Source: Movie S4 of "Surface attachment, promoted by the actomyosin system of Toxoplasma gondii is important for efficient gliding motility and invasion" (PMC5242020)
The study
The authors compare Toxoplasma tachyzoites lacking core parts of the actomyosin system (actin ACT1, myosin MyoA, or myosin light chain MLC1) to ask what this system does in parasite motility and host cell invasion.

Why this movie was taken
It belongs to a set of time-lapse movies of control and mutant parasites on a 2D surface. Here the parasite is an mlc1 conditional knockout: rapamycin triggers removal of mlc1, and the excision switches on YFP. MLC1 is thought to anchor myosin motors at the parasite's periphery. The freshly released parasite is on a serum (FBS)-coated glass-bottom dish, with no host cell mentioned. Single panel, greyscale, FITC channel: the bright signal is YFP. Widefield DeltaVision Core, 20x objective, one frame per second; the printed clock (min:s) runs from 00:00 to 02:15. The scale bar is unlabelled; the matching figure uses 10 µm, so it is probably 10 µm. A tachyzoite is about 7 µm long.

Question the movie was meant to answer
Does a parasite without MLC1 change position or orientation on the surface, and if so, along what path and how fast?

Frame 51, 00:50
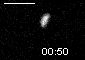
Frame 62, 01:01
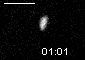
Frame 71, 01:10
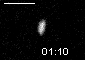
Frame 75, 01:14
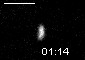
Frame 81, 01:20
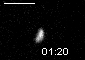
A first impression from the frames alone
Turning direction reverses when the crescent turns over, with similar turn per micrometre on both arcs. Seen: from about 00:22 to 00:50 the convex side is on the right of travel and the path turns anticlockwise. The outline then becomes nearly symmetrical and the path straightens. From about 01:15 the convex side is on the left and the path turns clockwise. My notes give roughly 16° per micrometre on both arcs (bar taken as 10 µm), and turning nearly stops when the cell pauses. Inference: the cell's own curvature acts as the rudder, so the force need only push along the axis and MLC1 is not needed for steering. Known: control tachyzoites circle one way on glass and turn the other way during helical gliding. This cell shows both geometries in one track, at much lower speed.

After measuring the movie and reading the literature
Mutant Toxoplasma reverses its turn when rolling over
One Toxoplasma parasite lacking the motor-anchoring protein MLC1 creeps along an S-shaped path and switches from anticlockwise to clockwise turning as its bent outline switches sides, which looks like a slow version of gliding turns already described in normal parasites.

First, what failed. The general claim, that a gliding parasite's path follows its body bend regardless of genotype or speed, did not survive. Using the constant fitted to this cell, turn rate was predicted in only one of five other gliding movies, the circling mlc1 cell, and there speed alone predicts almost as well. It failed in four of five. In the helical act1 cell a reversed bend went with clockwise turning in only 28-43% of moving frames. What remains is a description of one cell, one reversal.

That description is solid. The crescent-shaped parasite, from a line deleted for mlc1, rocks in place and then creeps along an S. With its convex side on the right of travel it turns anticlockwise by 70° in 4.1 µm. The bend fades and the path straightens. Around frame 73 the bend changes side, and the cell then turns clockwise by 69° in 4.8 µm. Averages are 16.9 and 14.5 degrees per µm, but the first arc itself drifts from 23 to 9. During travel, bend times forward speed explains 88-95% of the variance in turn rate, and unsmoothed blocks agree in sign in 19 of 19. The rule fails during the early rocking, and the path is 1.6 times more curved than the measured bend.

Seen: bend and turn reverse within about two seconds of each other, motion runs along the axis, and length and brightness stay steady. This argues against drift and an upright flip. Inferred: the cell rolled over. Untested: whether the bend steers, or a handed force pattern does and the bend only shows which side is down. A roll changes both, so this movie cannot separate them.

The paper calls this movie helical gliding and plots distance, speed and tracks, with helical runs shorter and slower in the mutant. It shows MLC1 at background from 48 h, but this cell was not measured. In print already: anticlockwise circular gliding on a side, helical gliding as a clockwise arc with a roll, and crescent shape as a likely contributor; side of contact linked to mode; mlc1 mutants gliding mostly in circles. New is one measured reversal in one mlc1 cell. It rolled less per distance than the single helical control, a difference I do not claim.

Next: many slow cells, with a marker for each side and tracer beads.

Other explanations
1. Passive drift or flow on an S path, about 5%. For: no tracers; the paper reports poor mlc1 attachment under flow. Against: axis within about 7° of the path in the sampled travelling frames, sideways motion about 8% of forward. A tracer-bead test cannot be run.
2. Active bending or straightening instead of roll, about 10%. For: gradual outline change from about frame 35. Against: similar opposite bends on both arcs, and a stiff cytoskeleton (established knowledge). One widefield plane cannot exclude it.
3. A handed force or contact pattern steers and the bend only reports which side is down: about 45% as the mechanism, overlapping the best explanation. For: PMC11631758 ties left contact to helical and right contact to circular gliding through actin flow; bend constants differ between cells, as they would if bend were not the only cause. Against: smooth scaling with bend in the main cell, but a roll changes both together.
4. Segmentation or display artefact, under 2%: stable across thresholds, unsmoothed blocks and by eye.

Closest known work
Nearest, PMC3906025 (opened, passages): counterclockwise circular gliding on a side; helical gliding as a clockwise arc with a 180° rotation and flip back to the left side; crescent shape said to be likely to shape both curved paths. Same: two gliding modes with opposite turns, with cell shape suspected. Left as new: a per-frame bend and turn measurement through one reversal in one mlc1 cell, without a visible lift.
PMC11631758 (opened, passages): left-side contact starts helical, right-side contact circular gliding, by actin flow; a force model.
PMC3954763 (opened, passages): mlc1 KO glides, mainly in circular trails; no S track in the passages read.
PMC4286792 (opened, passages): altered ookinete shape changes helical to roughly linear paths; a different parasite.
PMC2951370 (opened, passages): two formins affect helical and circular gliding differently.
PMC5242020 (opened): source.
Hakansson 1999, PMC25631: tried, not available. PMC13056149 (abstract opening only): diatoms change path curvature by switching contact sites.

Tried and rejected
1. General proportional rule: rejected, fixed constant fails in 4 of 5 other movies; in control and act1 helical movies R2 is 0.29 or lower, often negative.
2. In the mlc1 circular movie the bend adds almost nothing to speed alone: R2 0.77-0.86 vs 0.75-0.83. In the act1 circular movie speed alone does better than bend x speed (0.41-0.66 vs 0.24-0.35). In control circular the bend term does help (0.76-0.79 vs 0.02-0.21), with larger constants.
3. Bend magnitude against path curvature within circular movies: rho 0 to 0.23.
4. Path-curvature correlation in the main movie depends on smoothing: rho 0.44 (p 0.15) or 0.82; the axis-rotation test is stable.
5. Rule during rocking, frames 1-22: failed.
6. Reduced roll per distance: once in about 13 µm here against about 5 µm per cycle in one control; n=1 each, not claimed.
Invasion movies not opened; no myoA movie is supplied.

